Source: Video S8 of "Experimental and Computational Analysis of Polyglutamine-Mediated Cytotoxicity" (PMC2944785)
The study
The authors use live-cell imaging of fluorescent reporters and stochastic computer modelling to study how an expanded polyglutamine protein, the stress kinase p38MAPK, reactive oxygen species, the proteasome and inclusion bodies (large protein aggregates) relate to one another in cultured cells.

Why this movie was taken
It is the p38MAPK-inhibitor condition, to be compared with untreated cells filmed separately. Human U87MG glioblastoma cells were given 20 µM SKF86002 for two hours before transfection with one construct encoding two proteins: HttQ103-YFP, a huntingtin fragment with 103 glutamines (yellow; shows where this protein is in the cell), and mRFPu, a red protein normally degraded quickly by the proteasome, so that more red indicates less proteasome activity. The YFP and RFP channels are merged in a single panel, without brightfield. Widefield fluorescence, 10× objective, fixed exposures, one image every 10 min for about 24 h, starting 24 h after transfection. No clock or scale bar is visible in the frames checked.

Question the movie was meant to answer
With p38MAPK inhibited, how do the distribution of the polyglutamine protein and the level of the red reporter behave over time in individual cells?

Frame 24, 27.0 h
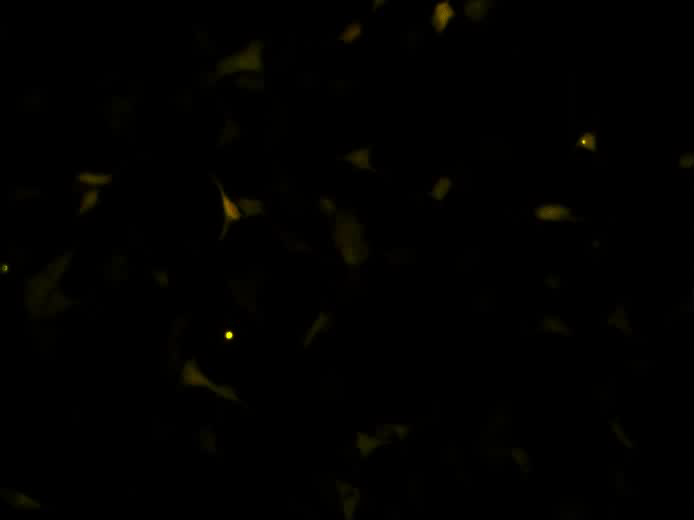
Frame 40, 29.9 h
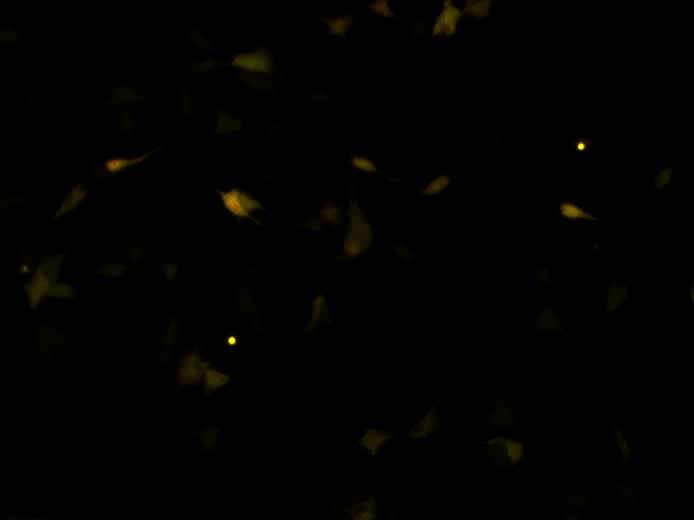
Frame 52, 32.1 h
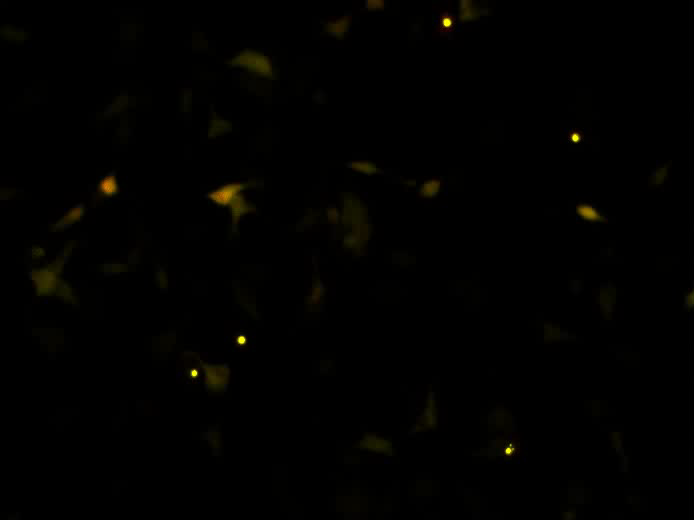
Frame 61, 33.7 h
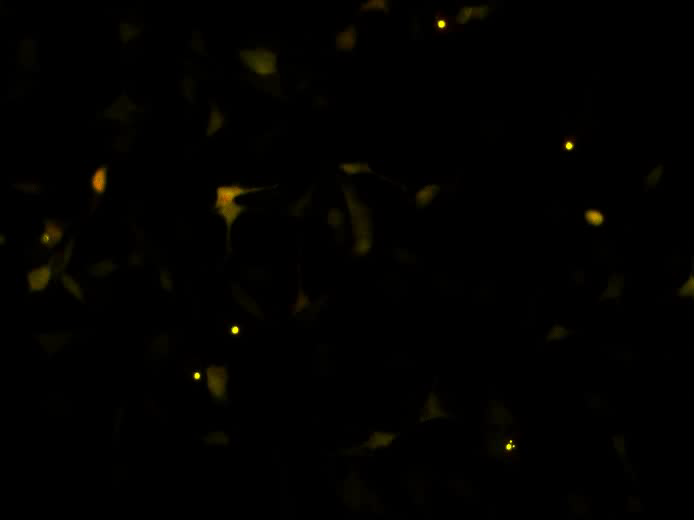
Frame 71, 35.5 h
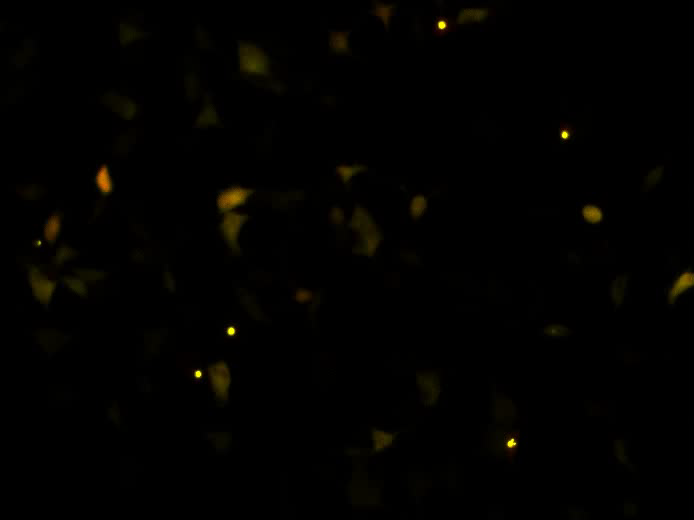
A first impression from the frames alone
A round YFP-excluding hole opens in a cell hours before its inclusion forms beside it. Seen: at 28.7 and 29.4 h this cell is ring-like, with a sharp dark round centre in its HttQ103-YFP. The hole looks smaller or partly closed at 29.9-30.1 h and is visible again at 30.8 and 31.5 h. The first bright speck then arises close to it at 31.3-31.5 h. The notes report the inclusion but not the hole, and most diffuse cells show none. Inference: the hole may be a large vacuole or macropinosome, an engulfed unlabelled cell, or a nucleus that excludes the protein. Established knowledge: some pyridinyl-imidazole p38 inhibitors, such as SB202190, cause vacuoles off-target in certain cell lines; whether SKF86002 does so here is unknown. Crowding or membrane stress beside a vacuole could favour nucleation, but one case may be coincidence.

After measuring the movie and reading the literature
Dark hole marks a second, unlabelled round body
The dark hole in one yellow cell is real, but the matching phase-contrast film shows a separate non-fluorescent round body sitting exactly in it, and a similar hole in a film without the p38 inhibitor closed with no inclusion by the film's end.

Untested first: no dye or confocal section shows whether the round body described here is inside the cell, is a cell, or is alive, and the proteasome-inhibitor movies could not be opened.

The first reader saw a round dark hole open in one HttQ103-YFP cell and an inclusion form beside it. Both are there, in one cell. The hole appears at frame 30, is sharp at 31-34, nearly fills at 35-43, and is clear again at 44-50; a speck starts around frame 46, some 10-12 px from its centre. A detector run over the whole film finds little else like it.

The cause becomes visible in Video S7, the same field frame for frame in phase contrast. A bright-haloed, non-fluorescent round body is present from the first frames, five hours before the hole. It starts beside the labelled cell, mostly outside its YFP, then slides across it without leaving a dark mark. From frame 30 it sits where the hole is: in the ten clear frames the centres are a median 1.0 px apart, against 10.4 px for random points in the host. It outlasts the diffuse YFP and remains to the end. So the hole is the imprint of another body, one of the options the first reader listed.

This is not specific to the p38 inhibitor. In the BSO film a body reaches a diffuse cell, a deep hole opens at frames 119-123 with the body in or near its centre (2.2-5.1 px), and the cell is whole again by frame 130. The untreated pair had no clear case. Holes are uncommon even where round bodies touch labelled cells: 2 of 26 tracks. The body must therefore come to lie differently, perhaps embedded rather than on top, but that step was not seen.

A link to nucleation rests on closeness in one cell. Around half of the host's lit area lies within about 11 px of the body's centre, and the inclusion arose where YFP was already among the brightest. A bright ring lay nearby before onset in 2 of 85 automatically counted inclusions; the second, in BSO, had no hole, and the BSO hole cell showed no inclusion during the three hours left.

The parts of the source paper read, including live-imaging Methods and Figures 1-3, 6 and S1, do not mention or show this. Engulfment of rounded or dead neighbours by adherent cells is established. I judge this a real but ordinary event.

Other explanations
1. Vacuole or macropinosome induced by the p38 inhibitor: about 0.03. For: related pyridinyl imidazoles cause vacuoles in some lines (PMC3154272). Against: the body pre-exists outside the cell's YFP, only one cell is affected, it recurs in BSO where no SKF86002 is described, and it outlives the diffuse YFP.
2. Nucleus excluding HttQ103: about 0.01. Against: no hole in frames 7-29 of the same cell, almost none in other cells, and a mobile phase-bright halo.
3. Gap between touching cells or processes: about 0.01. For: it abuts a second labelled cell. Against: a closed ring at frames 31-34 while the neighbour is separate, with a body in it.
4. Compression or display artefact: below 0.01. Against: 10 detections, smooth motion, agreement with the phase image beyond chance.
5. The round body is a rounded part of the host: about 0.03. For: the inclusion stays within about 3-14 px of the body for about 15 h, and a faint red haze overlies it. Against: before frame 19 body and YFP cell are largely separate.
6. The body or hole promotes nucleation (compatible with the main explanation): about 0.05-0.1. For: one cell. Against: a bright ring lay within 14 px four frames before onset in 1 of 11 inclusions in SKF, 0 of 38 untreated, 1 of 36 in BSO, so 2 of 85. The BSO one had no hole, and the BSO hole cell stayed diffuse (peak YFP 93 or less in the frames measured to 140). That cell was followed only about 3 h after its hole, so a later inclusion is not excluded.

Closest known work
Nearest opened: PMC7864402 (in part). Adherent epithelial and mesenchymal cells engulf dead neighbours; a round cell lies enclosed by the host cytoskeleton, at about 0.1-1% in fibroblasts over hours. Same: a round body enclosed by adherent-cell cytoplasm, rarely. Differs: dyed and confocal, normal cells, no polyglutamine; engulfment is proven there and not here. What is left as new: only that such an event occurred in one HttQ103 cell before its inclusion.
PMC5624876 (in part): cell-in-cell stages in adherent A431 and MCF7; inner cell round in a large vacuole, leaving again in 4 of 13. Same: round inner cell, possible exit as in BSO. Differs: carcinoma lines, shown by EM.
PMC6695441 and PMC8325834 (abstracts only): non-professional phagocytosis and leukocyte engulfment by cell lines.
PMC3154272 (in part): SB202190 vacuoles are cell-type specific and independent of p38; SKF86002 and U87MG gave no match. A rival, not matched here.
PMC10803372 (abstract only): vacuolation by related inhibitors via PIKfyve.
PMC2593798 (opened): huntingtin inclusions indent the nucleus; different order and organelle.
Searches for engulfed cells with polyglutamine inclusions found nothing closer.

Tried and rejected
Nucleus, vacuole, gap and compression were tested against the phase film and rejected as above. Simple light-blocking was rejected because the body sat over the cell at frames 22-29 with no hole. The idea that any round body over a labelled cell makes a hole was also rejected: 2 of 26 tracks. A first, stricter search for rings over diffuse cells in S8 and S2 found only this cell and two rounded fluorescent cells. The ring tracker is unreliable after about frame 85 (it lands on the inclusion at frame 103), so late positions are judged by eye. The first inclusion-onset count returned nothing and was rerun; the automatic count may miss or split inclusions. A full-text word search proved unreliable and is not used as evidence.

